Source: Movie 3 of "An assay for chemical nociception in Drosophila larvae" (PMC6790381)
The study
The authors set up a behavioural test in which a small drop of a chemical solution is put on a freely crawling Drosophila larva. They use it to ask how larvae respond to acid, which sensory neurons and interneurons matter, and whether earlier injury changes the response.

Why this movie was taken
It is part of the basic description of the assay and shows one larva given 5% HCl; companion movies show normal locomotion, water and 9% HCl. In the standard assay a mid-third instar larva crawls on a polystyrene plate cover for about 10 s, then 1.5 µl of solution is pipetted onto its posterior end and its behaviour is scored for 10 s. The view is a single panel in ordinary light, with no fluorescent marker; the speckled grey area is the background surface. The genotype of this larva is not stated (w1118 is the study's control strain). No clock or scale bar is visible in the frames supplied, and the frame interval is not given.

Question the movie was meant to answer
What does the larva do before and after 5% HCl is applied, and does its behaviour change?

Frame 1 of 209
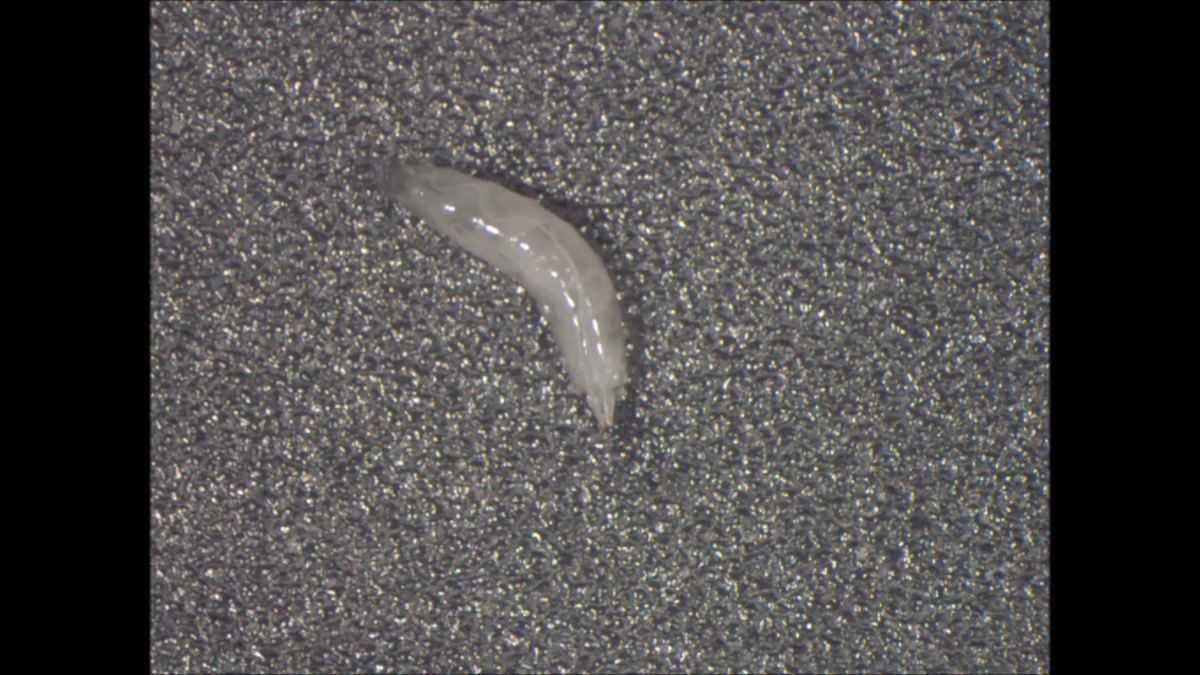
The larva is an intact sensorimotor system, and at this point it appears undisturbed, with no droplet visible on or around it. Its body is a fluid-filled tube of repeated segments, whose wall muscles are driven by motor neurons in the ventral nerve cord. In forward crawling, known from other work, contraction waves run from tail to head, each segment shortening in turn. Beneath the translucent cuticle, paired tracheal trunks run along the back and converge on the posterior spiracles at the narrow, slightly tinted tip; the darker, tapered opposite end is the head, where the mouthparts lie.

Class IV multidendritic neurons spread branched endings under the epidermis of each segment. In other studies they detect harmful heat, harsh touch and chemicals, and through interneurons in the cord they can replace crawling with a sideways corkscrew roll. The experiment asks whether 5% HCl on the posterior end engages such an escape programme.

For now the larva lies dorsal side up, fairly extended and gently curved, with its trunks in view along the back. That posture fits ordinary crawling or a shallow turn, though one frame cannot show movement. The dorsal trunks will serve as a natural marker: if the animal rolls, they should swing around the body axis.

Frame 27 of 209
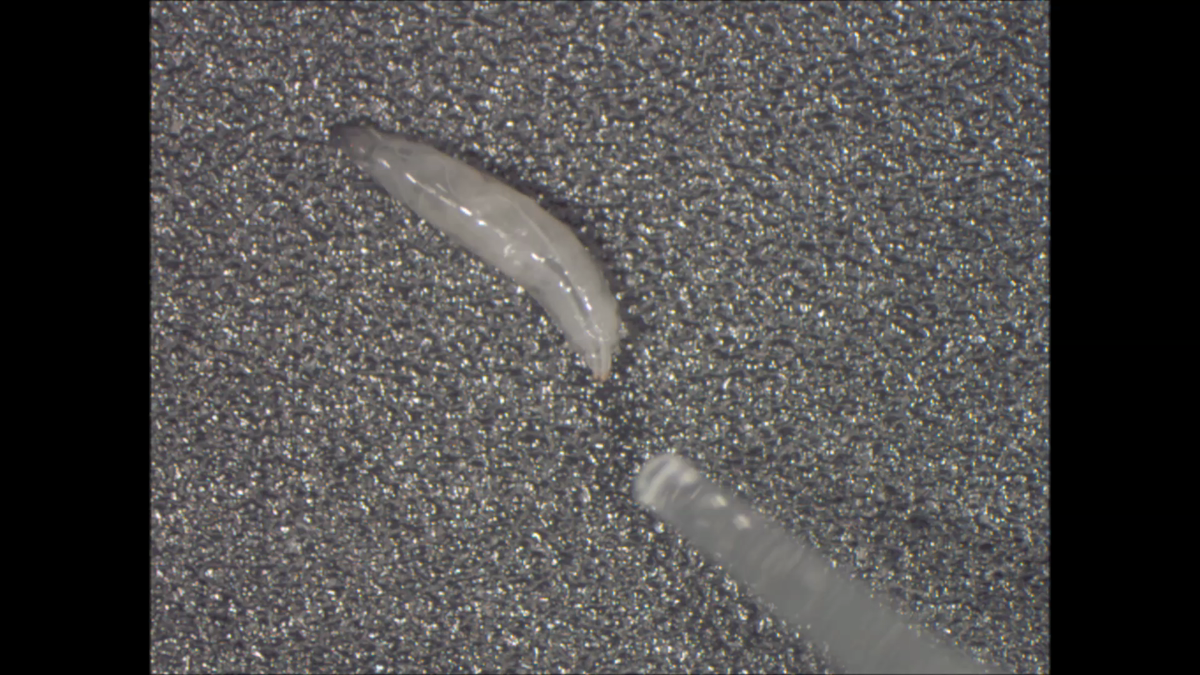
The larva is crawling forward. The head advances in small steps with a pause, and the tail lags before being drawn up over the last third of the interval. That uneven progress fits peristalsis: in other work, segmental motor circuits fire in sequence from tail to head, pushing body fluid and gut forward while the mouth hooks and ventral denticles grip the surface. Single waves along the body wall can't be resolved here. The initial bend also relaxes as the rear follows the front onto a straighter course, so frame 1 caught a larva in mid-crawl.

The pipette tip has come close behind the posterior spiracles, but no droplet is visible on the cuticle, so this is still the pre-acid baseline. The dorsal side stays up, with no roll or tight curl. The tail's later advance coincides with the tip's approach, but an ordinary stride explains it; a response to air movement or vibration, probably through chordotonal neurons, can't be excluded.

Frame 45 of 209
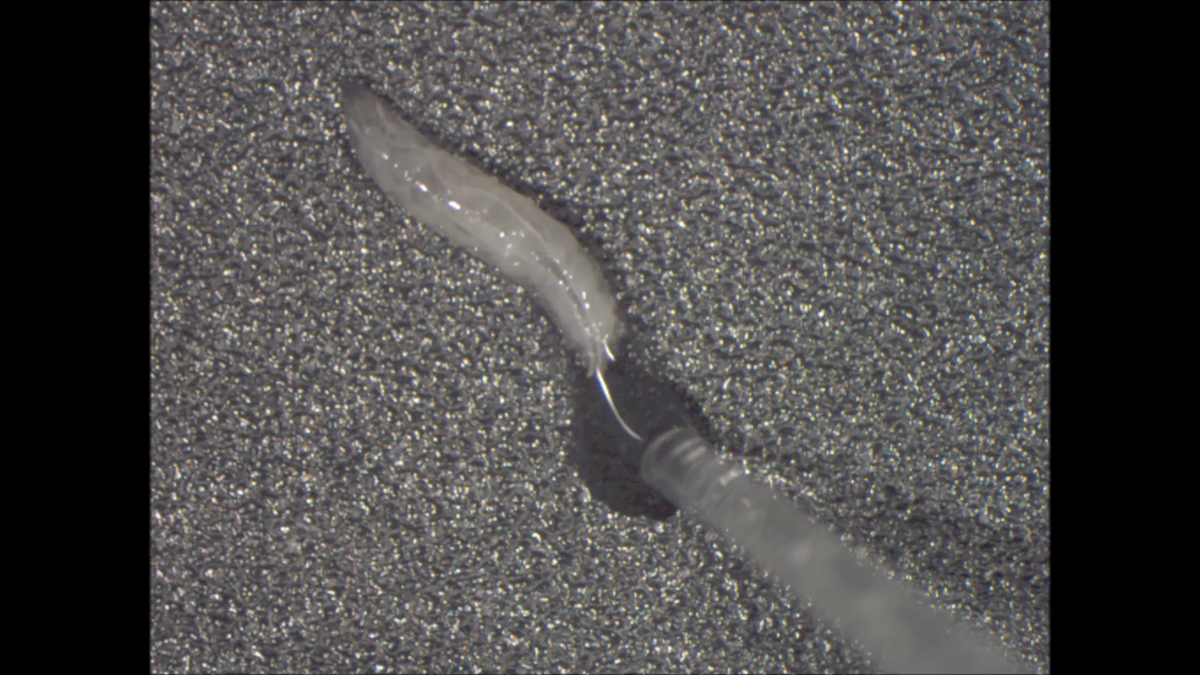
The larva has just met the acid, but no escape behaviour has begun. The liquid first lands on the plate behind the animal, then spreads until it joins the posterior end, wetting the spiracle region by the current frame.

Before that contact, the larva swings its head and front segments toward its right while the tail stays almost in place, bending the body into a shallow S. Because this turn precedes visible wetting, it is probably an exploratory head sweep or steering within the crawl, made by unequal contraction of left and right body-wall muscles, though air movement or vibration from the pipette could have contributed.

The tracheal trunks remain on the upper side, so the body has not rolled. Protons must probably cross the cuticle before exciting class IV endings in the tail segments, and the signal must then recruit cord interneurons and muscles. The lack of a response at first contact therefore doesn't yet show insensitivity.

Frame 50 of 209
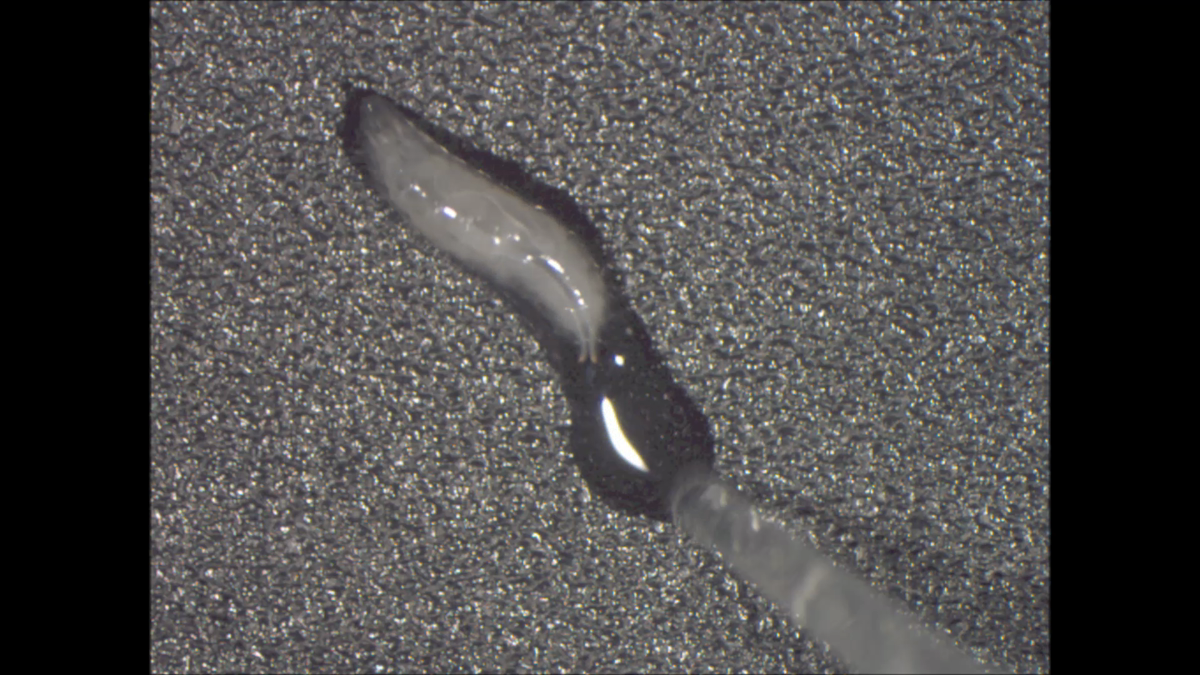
The acid now reaches far more than the tail, but the larva has not started to roll. A wet margin runs forward along both flanks and closes around the head, probably drawn by capillarity along the groove between cuticle and plate. Class IV fields in many segments could therefore be exposed, as could the chemosensory organs of the head, so any later response can't be assigned to tail neurons alone.

The body shortens slightly: the head draws back while the spiracles move a little forward. Longitudinal body-wall muscles probably contract, either as an early withdrawal or as a phase of the crawl; this brief change can't separate them. Refraction by the liquid also blurs the cuticle's edge, making the tail look more transparent, so its fading outline is not evidence of tissue damage. The tracheal trunks remain dorsal and the shallow S persists, so neither a roll nor a tight curl has replaced the earlier posture.

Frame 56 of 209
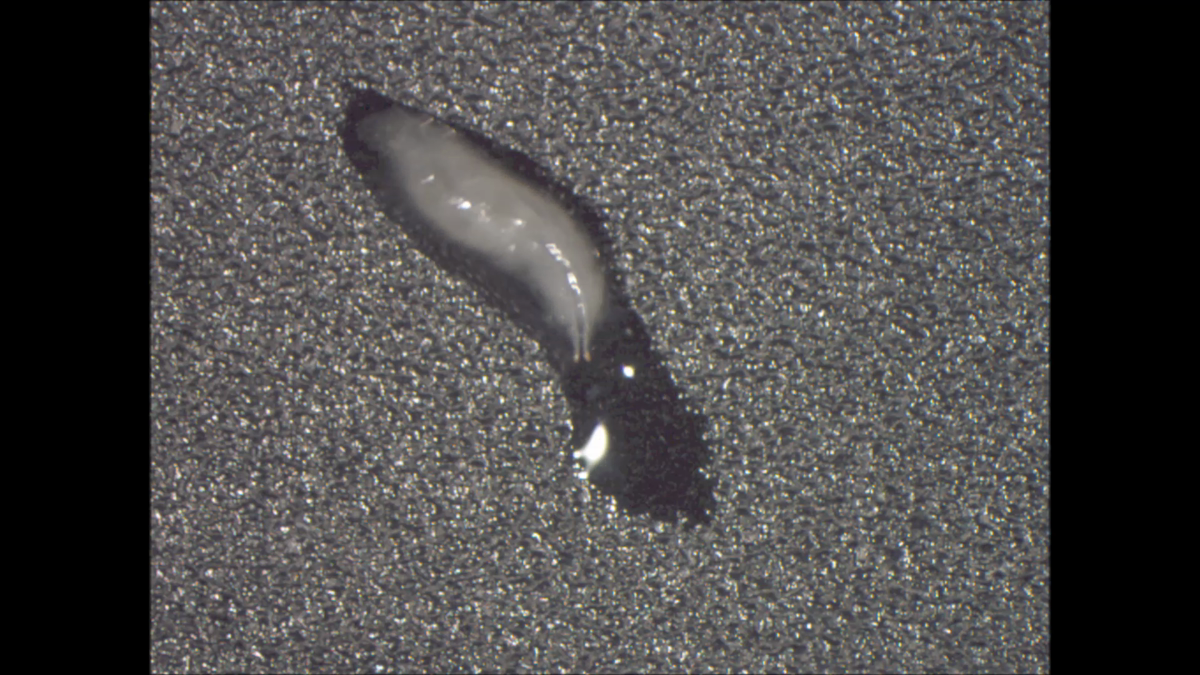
The larva is now pulling its front end back, the clearest movement since the acid arrived, though still not a roll. The pale head tissue withdraws from the leading edge of the wet margin while the spiracles stay almost in place, so the shortening is mainly at the front. Over the same interval, the smooth reflections along the back break into short, closely spaced bands. Longitudinal body-wall muscles are probably contracting and wrinkling the cuticle, although a thinning liquid film could also expose existing folds.

Most of this change comes as the pipette leaves, and the acid stays behind around the body. Withdrawal could therefore be driven by nociceptors or head chemosensory neurons, but disturbance of the liquid, or an ordinary head retraction before a turn, remains possible. The tracheal trunks stay dorsal and the gentle bend persists. If nociceptive input is building in the cord, it has not yet produced the corkscrew programme.

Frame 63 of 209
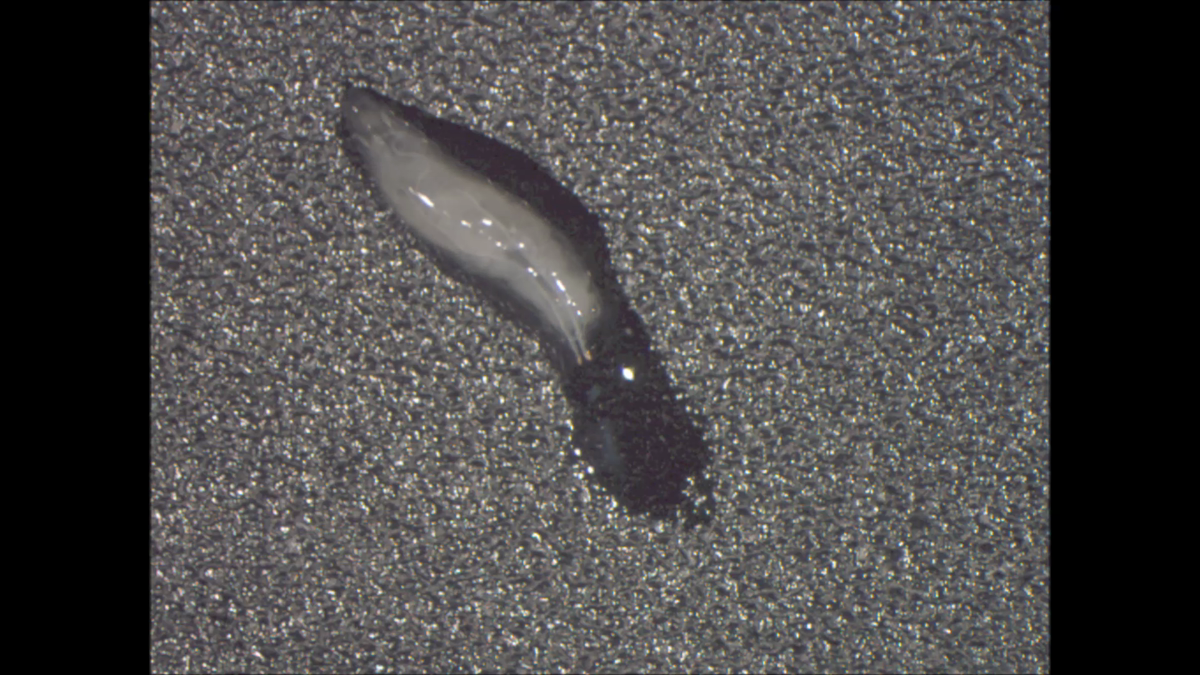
The larva reverses the withdrawal seen just before. The head and front segments stretch forward again, filling the tip of the wet margin, while the spiracles stay nearly in place. The trunk becomes slimmer and straighter, and its middle shifts toward the animal's left, leaving a wider wet strip along the right flank. In a fluid-filled body, relaxing longitudinal muscles and contracting transverse ones would squeeze fluid forward and lengthen the front; unequal left-right muscle tone probably moves the midbody. The liquid also seems to thin over the head, revealing more internal structure, so part of the apparent extension may be optical, as may part of the earlier retraction.

The change is gradual. The spiracle pair tilts as the tail realigns, but the tracheal trunks don't swing around the body, so this is a bend relaxing, with at most a slight twist. Renewed reaching could be attempted escape by crawling or an ordinary head extension; with the tail not yet following, forward locomotion hasn't clearly resumed.

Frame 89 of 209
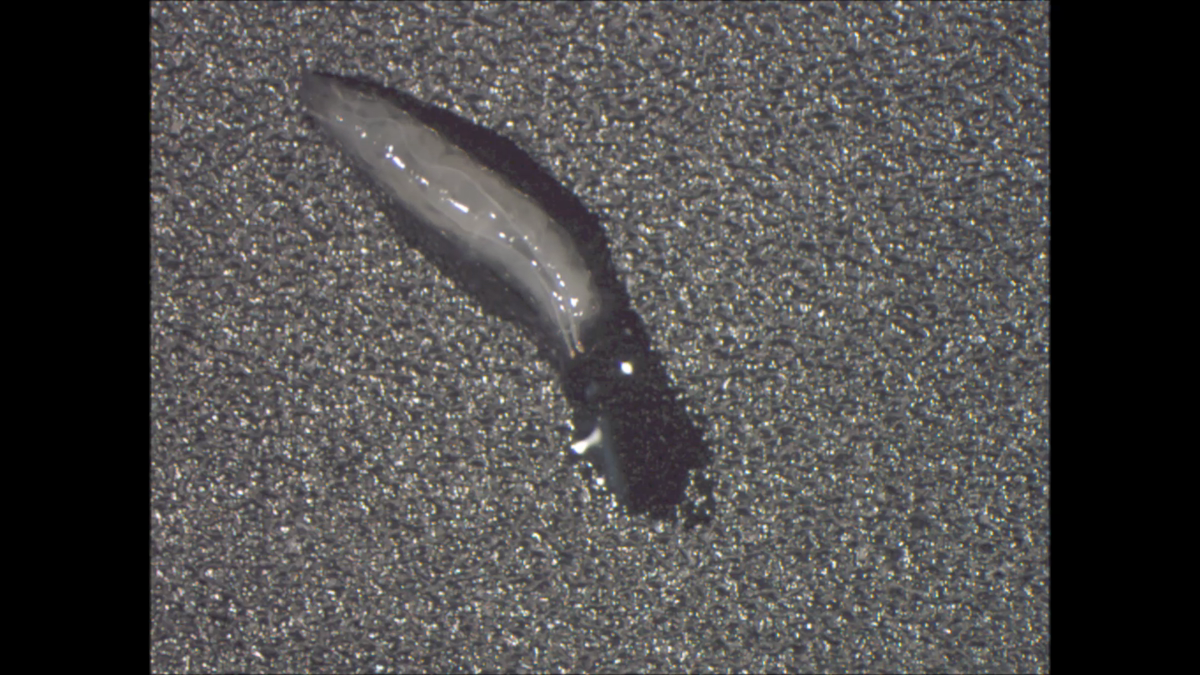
The larva keeps reaching forward, and its head now lies beyond the tip of the earlier wet margin. This supports the previous note's reading of a real extension rather than only clearer optics. The head advances early, pauses, then makes a smaller second reach, while the spiracles creep forward much less. The trunk becomes longer and slimmer, leaving a wider wet strip on its left flank. Body fluid is probably being squeezed into a relaxing front end, but the rear doesn't complete a stride as it did before the acid.

This could be a slow attempt to crawl out of the liquid or exploratory reaching. Capillary adhesion, poor denticle grip on the wet plate or altered motor drive could each hold the tail back, and the frames can't separate them.

The tracheal trunks remain dorsal. The right trunk is easier to trace forward, probably through thinner liquid or a slight twist. Despite continuing exposure, the larva hasn't rolled.

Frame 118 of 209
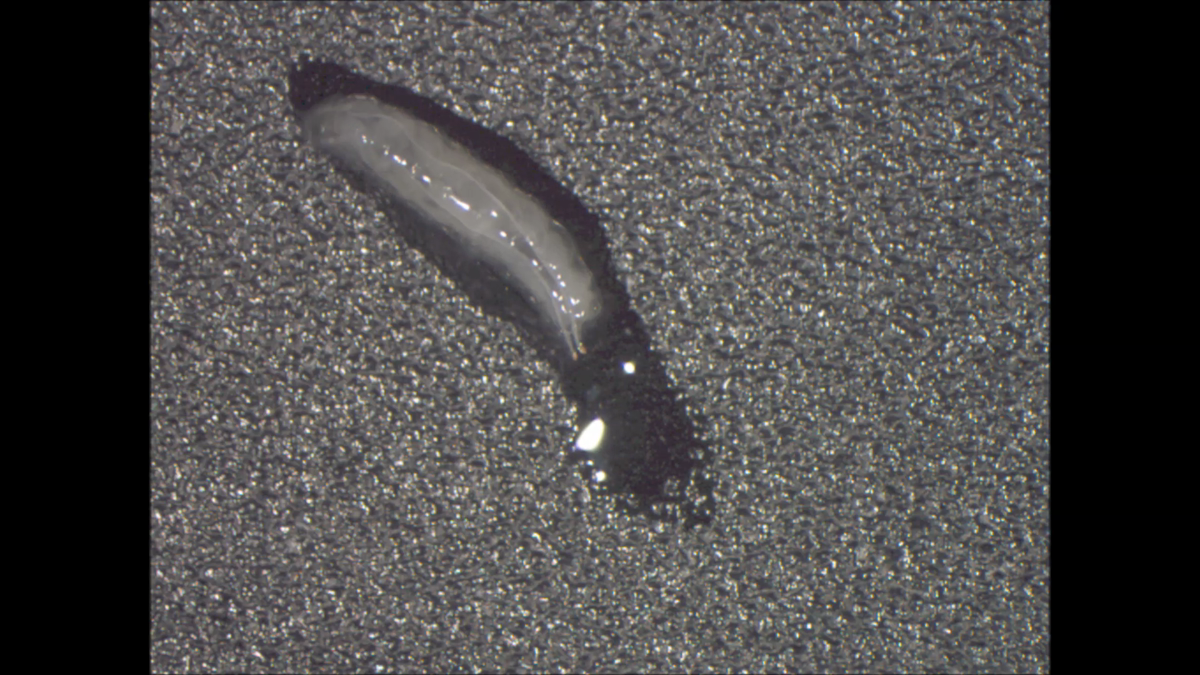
The larva stops reaching and withdraws its head again. It first stretches a few per cent longer than before, then holds that posture with the tail anchored. Near the end, the front segments shorten quickly into a broad, blunt end that shifts toward the animal's left. The spiracles and midbody hardly move, so longitudinal muscles in the front segments probably contract locally, slightly more on the left, rather than a wave passing along the whole body.

The head leaves a wet patch where it had been, extending beyond the earlier margin. Acid has therefore probably been carried or drawn forward with it, so reaching has not freed the head from the liquid. Acid-sensitive nociceptors or head chemosensory neurons could trigger the retraction, but an ordinary pull-back before a head sweep fits too. With the pipette long gone, its movement is unlikely to explain this second withdrawal.

The tracheal trunks remain dorsal. The response so far is repeated extension and retraction of the front, without rolling or a completed stride.

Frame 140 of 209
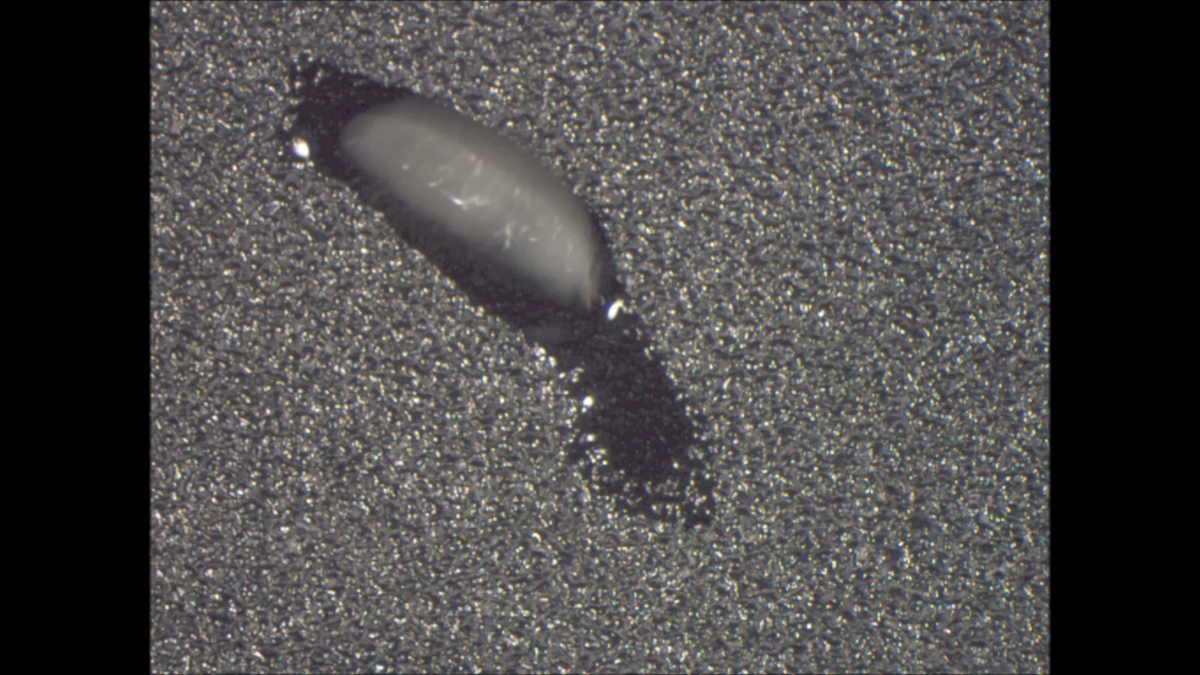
The larva abruptly shifts from slow head movements to a fast, whole-body action, probably the start of an escape roll. For most of the interval it only re-extends its front a little toward its left, with the tail anchored. Then, in the last few frames, head and tail draw toward each other and the trunk becomes short and broad. Longitudinal muscles in many segments must be contracting together, thickening the fluid-filled body, unlike the earlier local retractions.

The midbody also jumps toward its right, uncovering a broad wet strip on its left, and the spiracles move from the left edge of the tail to the right. The paired trunks can no longer be traced. Together these changes fit rotation, but motion blur and the liquid film could hide the trunks, and a bend with violent contraction remains possible.

The delay after wetting fits acid slowly reaching class IV endings until cord circuits cross a threshold, though this movie doesn't identify the neurons.

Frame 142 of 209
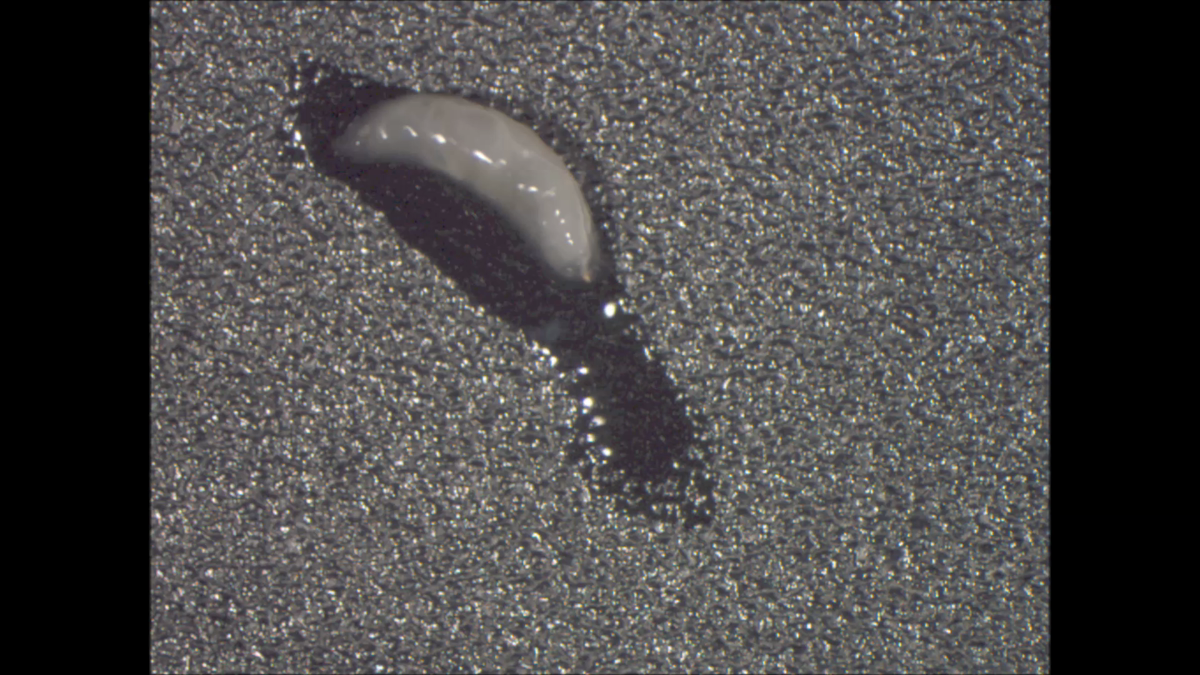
The larva has bent its whole body into a C, the posture that in other work accompanies the corkscrew escape roll. Head and tail now sit toward the wet strip on its original left, while the midbody bows to the original right. Longitudinal muscles along the inner curve are probably contracting while those on the outer curve yield. In just two frames, the broad trunk becomes slimmer and sharply outlined, so some of the breadth I attributed to whole-body contraction was probably motion blur.

The body wall now looks smooth where the paired tracheal trunks used to lie. A fine line runs forward from the spiracles along the outer edge, probably one trunk seen from the side. The dorsal surface has therefore probably turned outward, putting ventral muscles on the inner curve. This strengthens the case for axial rotation, but a full turn isn't yet shown. The outer flank stays near its former position, so the larva hasn't rolled clear of the acid.

